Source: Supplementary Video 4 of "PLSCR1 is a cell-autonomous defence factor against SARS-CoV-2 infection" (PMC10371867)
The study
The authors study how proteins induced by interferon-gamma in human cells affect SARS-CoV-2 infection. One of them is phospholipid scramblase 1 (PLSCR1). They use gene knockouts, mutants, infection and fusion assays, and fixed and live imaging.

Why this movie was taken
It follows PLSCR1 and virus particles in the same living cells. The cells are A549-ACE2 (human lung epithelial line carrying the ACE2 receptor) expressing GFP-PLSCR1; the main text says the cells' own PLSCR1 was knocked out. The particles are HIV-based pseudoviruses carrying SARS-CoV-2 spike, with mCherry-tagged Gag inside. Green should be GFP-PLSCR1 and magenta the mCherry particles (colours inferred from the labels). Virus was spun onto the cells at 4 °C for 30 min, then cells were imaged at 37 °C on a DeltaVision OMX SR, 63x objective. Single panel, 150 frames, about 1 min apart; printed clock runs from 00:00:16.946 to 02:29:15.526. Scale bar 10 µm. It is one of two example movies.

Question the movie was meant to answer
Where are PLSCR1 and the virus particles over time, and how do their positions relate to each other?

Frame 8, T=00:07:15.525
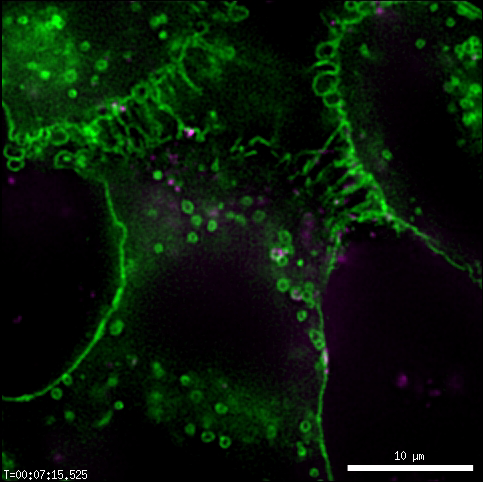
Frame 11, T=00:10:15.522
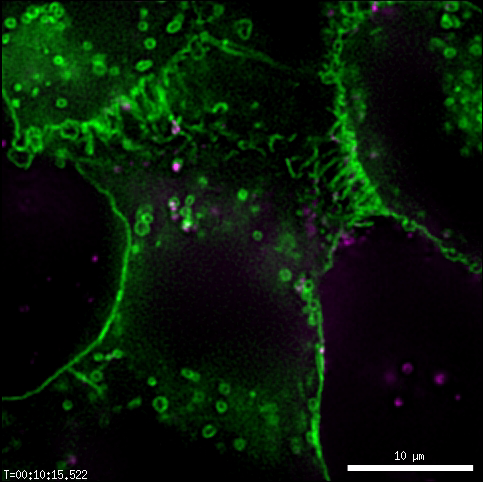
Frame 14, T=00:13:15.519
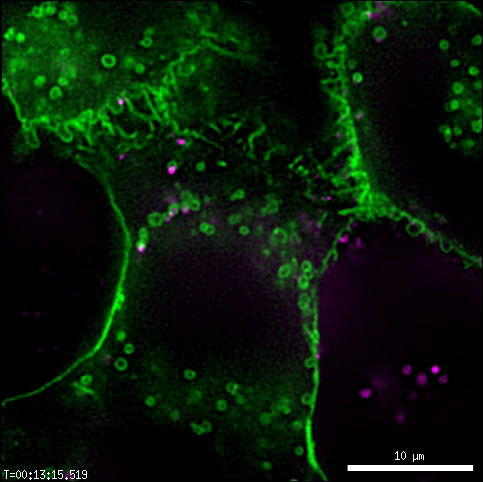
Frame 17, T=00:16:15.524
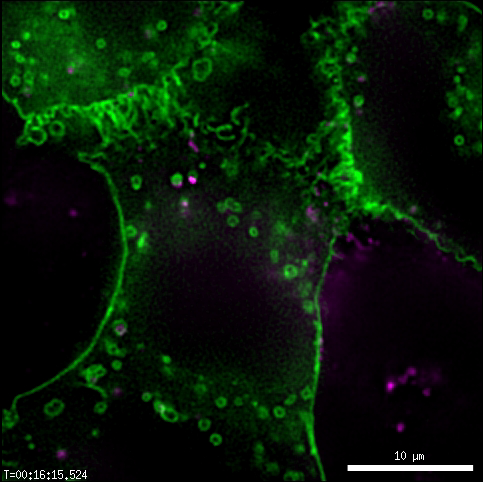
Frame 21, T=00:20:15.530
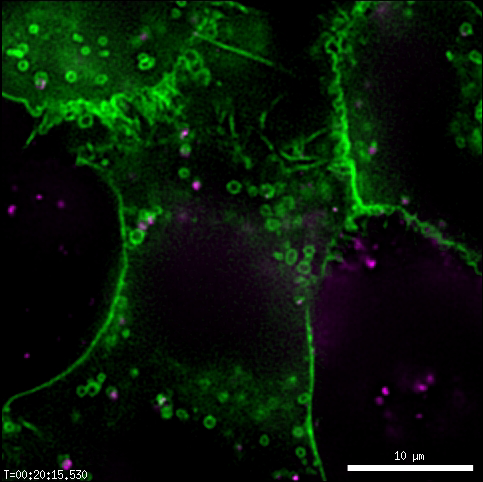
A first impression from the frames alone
Virus signal shifts into PLSCR1-rimmed vesicles and stays there to the end without visible loss. Seen: mCherry is mostly at borders and protrusions at the start. By about 45 min bright mCherry sits inside PLSCR1 rings, and several rings are still bright at 149 min. When signals fade, rim and virus usually fade together, which fits focal movement. Known: particles that fuse should lose their core to the cytosol, while trapped or degraded particles can leave lasting lysosomal mCherry. Inference: particles, or residual protein, are retained in PLSCR1-positive lumens for more than an hour. That fits stalled fusion, but also particles that were never able to fuse.

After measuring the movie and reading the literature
Virus signal gathers in PLSCR1 vesicles, persists
In one well-imaged cell, red virus-core signal moves from the cell edge into vesicles ringed by the antiviral protein PLSCR1 and is still seen there after 2.5 hours, but neighbouring cells with almost no visible PLSCR1 also keep red signal, so the movie does not show that PLSCR1 holds the virus there.

Three tests that the retention claim needs cannot be run on these movies: following a particle for more than an hour, a readout of content release, and a knockout or spike-less control. Tracking was tried and failed the first (0 tracks of 60 min or more). What follows concerns where the signal is, not why.

At the start mCherry-Gag lies mainly on cell borders and protrusions, while the GFP-PLSCR1 rings in the cytoplasm are already present and mostly empty. In the one central cell counted, spots lying in a ring rise from 5/136 (4%) in the first ten frames to 42/90 (47%) by f36-75 and 67/127 (53%) in f111-150; rings taken ten minutes away give 3, 17 and 11%. The level depends on the cut-off (34% late at 4 px), the rise does not. Detected rings also become more numerous, so focus may add to it. About half the late spots are not in a detected ring. Spot brightness does not collapse, but falls somewhat after a mid-movie peak (median 29, 43, 34).

Video 3 repeats the shift only weakly: 9, 5, 8, 14 and 16% against a null of 1-6%, clear only after about 75 minutes, with much virus staying on the border.

In Video 4, two of two GFP-dark neighbouring regions also hold compact mCherry puncta to the end; the right one brightens, the left one's brightest spots fade somewhat. Video 3's dim and dark regions keep puncta too. That these are knockout cells without transgene is inferred. If so, PLSCR1 is not needed for such persistence.

The best explanation is routine uptake into late endosomes or lysosomes whose membrane carries PLSCR1, with mCherry remaining in the lumen. Stalled, never-fusing and degraded particles would look alike here, and turnover is not excluded. A fusion block by PLSCR1 is supported by the paper's own assays (Fig. 3h; ED Fig. 5f), not by this movie. Antiviral-defective PLSCR1 mutants still mark virus vesicles (ED Fig. 8i), so ring location alone does not report restriction.

Fig. 4c already shows the shift and its presence at 128 min. The nearest external work trapped pseudoviruses in IFITM3 endosomes with a true release marker, and labelled SARS-CoV-2 VLPs reach acidic vesicles. What remains new is a count and a caution. Interest is low.

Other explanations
1. Fusion stalled by PLSCR1, cores held in the lumen. The paper's split-luciferase assay (Fig. 3h) and nucleocapsid data (ED Fig. 5f) support a fusion block, but the test this claim needs here (content release, knockout or spike-less control) cannot be run. Persistence in GFP-dark cells, 2 of 2 regions in Video 4, speaks against the retained signal being due to PLSCR1. About 8% that most of it needs PLSCR1.
2. Particles that never could fuse. Fully compatible and not separable; probably contributes.
3. Steady state of loss and fresh uptake. Not excluded, because 0 tracks reach 60 min and border particles remain; about 25% that turnover contributes substantially.
4. Chance overlap. Rejected for the main cell (53-55% against 8-11% with time-shifted rings) but not for Video 3 before ~75 min (8% against 6%). Axial offset of individual particles is not excluded.
5. Focus or ring-detectability drift inflating the rise. Partly excluded: rings per frame rise about fourfold, yet the excess over the null grows from ~1 to ~40 percentage points.
6. Bleed-through. Rejected: GFP ~3-5 at dark-cell mCherry spots; mCherry 4-5 in empty rings against 44-67 in loaded rings after f35.

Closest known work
Nearest opened: PMC10371867 (source; opened). Same: shift into PLSCR1 vesicles, still there at 128 min in Fig. 4c; vesicle retention of live-virus nucleocapsid with a knockout comparison. Left as new: only a count of the shift over time and the remark that GFP-dark neighbours also keep the signal.
PMC6347298 (opened, passages): single HIV-core influenza pseudoviruses trapped in IFITM3+ endosomes, with a content-release marker and vector control; different factor and virus, stronger test.
PMC11359012 (opened, passages): mCherry-labelled SARS-CoV-2 VLPs co-localise with LysoTracker, and in many pHluorin is lost without change in mCherry; no PLSCR1 manipulation.
PMC11486371 (opened, passages): PLSCR1 restricts the endosomal spike route, mechanism undetermined; no comparable live movie in the passages read.
Abstracts only: PMC11915802 (PLSCR1 lowers surface ACE2), PMC3974867, PMC3739801.

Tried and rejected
A check returned no output and was rerun as a check. The dark-right trace in a check drifted onto the scale bar and is discarded; the dark-left trace hops and is not used. Automatic tracking never bridged 60 min in any region. Loaded rings are brighter in GFP than empty ones late (61 vs 48, 52 vs 42, 46 vs 36) but not early (54 vs 58); they are selected for focus, so not read as recruitment. A time-shifted null and three distance cut-offs were added: they keep the shift in the main cell, lower its absolute level at 4 px (30-34% late), and weaken Video 3. The source text was opened in the same round as some measurements, before ring scoring was finished.

